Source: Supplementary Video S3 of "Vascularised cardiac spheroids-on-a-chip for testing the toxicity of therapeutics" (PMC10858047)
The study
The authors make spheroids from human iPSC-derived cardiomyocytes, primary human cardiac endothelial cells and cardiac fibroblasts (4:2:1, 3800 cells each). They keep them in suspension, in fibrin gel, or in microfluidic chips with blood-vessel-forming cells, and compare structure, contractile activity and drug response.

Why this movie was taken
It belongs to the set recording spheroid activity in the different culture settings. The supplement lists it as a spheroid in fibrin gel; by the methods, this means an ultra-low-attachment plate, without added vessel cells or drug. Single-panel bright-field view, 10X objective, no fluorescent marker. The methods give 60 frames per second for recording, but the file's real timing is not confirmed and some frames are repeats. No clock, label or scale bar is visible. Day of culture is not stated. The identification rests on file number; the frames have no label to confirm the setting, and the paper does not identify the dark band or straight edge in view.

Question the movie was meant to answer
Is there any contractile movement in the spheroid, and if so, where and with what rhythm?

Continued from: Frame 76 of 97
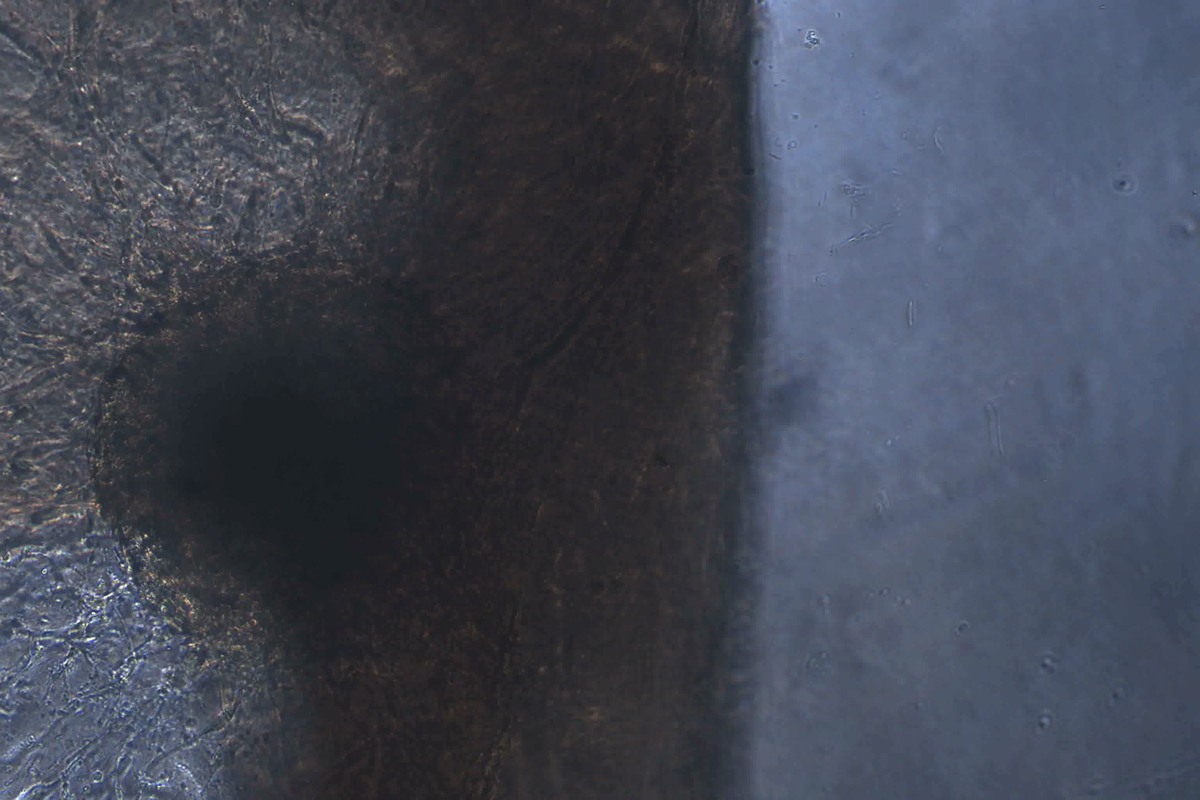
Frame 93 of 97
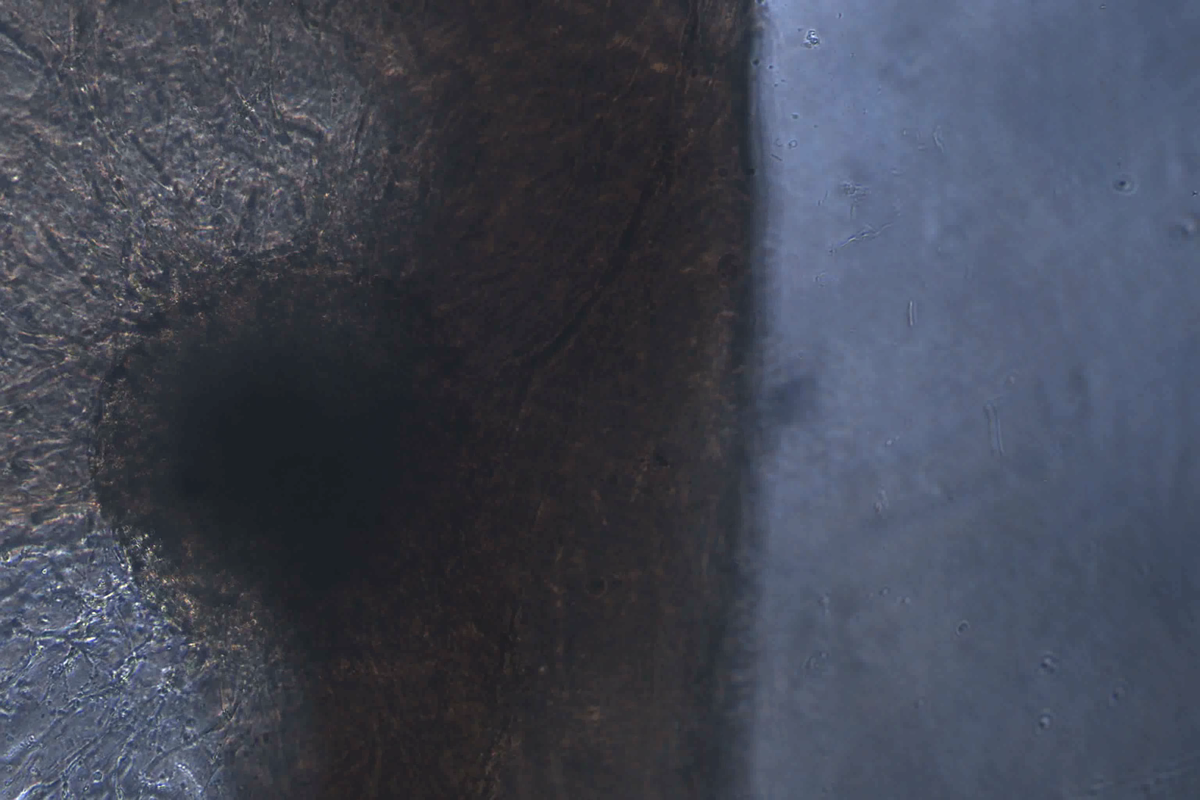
The spheroid beats twice more and is at rest again now. Its granular rim moves toward the core at frame 80 and is nearly back by frame 83. The next beat is first seen in the lower outgrowth at frame 89, displaces the whole rim at frame 91 and is over by frame 93. The mesh of elongated cells follows each time and recovers, so the cardiomyocytes have developed no sustained contracture and the outgrowth shows no visible advance.

The dark band moves with both beats. Its crease shifts slightly toward the outgrowth side and blurs, and its straight edge moves a little outward; both positions recover as the rim relaxes. This fits cardiomyocyte shortening deforming the band through attached cells and fibrin, with elastic recoil restoring it. The crease stays slightly soft after its position has recovered and sharpens suddenly at frame 85, which is better explained by compression than by lasting strain.

These are the ninth and tenth beats. They keep the spacing of about 10 frames, so the rhythm stays regular in frame number while its rate in time is unknown.

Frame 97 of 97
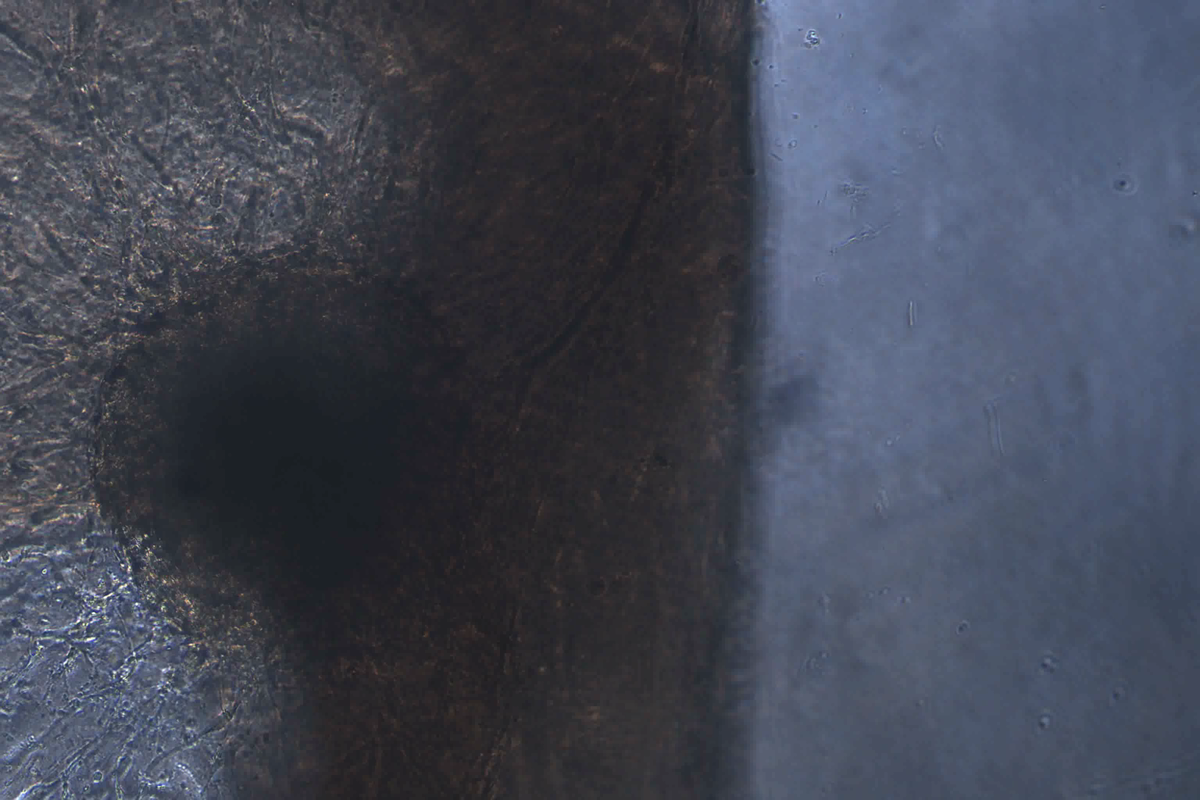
The spheroid rests throughout this interval. Its granular rim, the attached mesh of elongated cells and the crease in the dark band hold their positions to the last frame. The crease looks darker and the texture changes at frame 97, but this affects the whole picture, including the empty area beyond the straight edge, without moving anything, so it is an image refresh and not the start of a beat. The cardiomyocytes are probably in diastole; at the established spacing, the next beat would fall just after the recording ends.

Overall, the movie supports ten brief, reversible contractions, seen best at the rim facing the outgrowth, with smaller coupled movement in the mesh and dark band, elastic recovery and no contracture. They recur about every 10 frames. The rhythm is therefore regular in frame number, but the rate in time is unknown, and the opaque core hides where each contraction starts.

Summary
This engineered heart tissue beats repeatedly and recovers elastically. Cardiomyocytes probably shorten together through gap-junction coupling and calcium-driven myosin pulling, though neither calcium nor coupling is measured here. They pull the granular rim inward by about 3–4% of the spheroid's visible radius, and the attached outgrowth moves with it, less with distance.

The rim shows ten similar, reversible events, starting near frames 2, 12, 21, 31, 40, 50, 60, 70, 80 and 89. Each displaces the tissue for about three frames, then the rim rests for about six. The resting position returns every time, so there is no contracture, and the outgrowth does not visibly advance. The dark band moves in step: its crease shifts slightly toward the outgrowth side and its straight edge slightly away from the spheroid. Clock times cannot be given because the playback timing is unconfirmed.

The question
The movie answers this partly: clearly for contraction and regularity, not for rate. The spheroid contracts, seen best at its rim facing the outgrowth, with smaller movement in the adjoining mesh and weaker movement in the dark band. The opaque core hides where each beat starts.

The ten events recur every 9 or 10 frames, averaging about 9.7, so the rhythm is regular in frame number. Frames 70–73 show one beat well; the stationary objects beyond the straight edge exclude drift. About one frame in four repeats its neighbour, leaving roughly seven distinct images per beat. At 60 frames per second the rate would be about 370 per minute, implausibly fast: comparable human cardiac spheroids beat spontaneously at about 1–2 per second (PMC7033479). The file was probably subsampled or speeded up.

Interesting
1. The rim moves inward within about one distinct image in most events but usually returns through an intermediate position. This could reflect fast, synchronous activation followed by slower calcium removal and matrix recoil. The intermediate positions are separate images, not repeats. Confidence is moderate for the asymmetry and low for the cause, because only two or three distinct images cover each beat. High-speed imaging with timestamps and a calcium dye would test it.

2. The mesh beside the rim moves toward the core with each beat, and its displacement fades outward. I think passive traction through cells and fibrin is likely, but beating cardiomyocytes within the outgrowth are possible. The lower rim and mesh lead the upper side by about half a distinct image; this could be a spreading contraction, but row-by-row camera readout would look the same. Confidence is high for coupled motion, low for the cause and for the lag. Beads in the gel, calcium imaging, a global-shutter camera and troponin, vimentin and CD31 staining would separate these.

3. The dark band deforms with every beat, but unevenly: its crease moves less than a fifth as far as the rim and toward the outgrowth side, while its straight edge moves about 40% as far as the rim in the outward direction. The band may be tissue or gel that bulges, tilts or is squeezed when the spheroid shortens, so rim motion alone might miss part of the work done. Confidence is moderate for the movement, low for its meaning, since the band is unidentified and its blurred edge could partly be a shifting shadow. Optical sectioning, local stiffness measurements and cutting the attachment would test it.

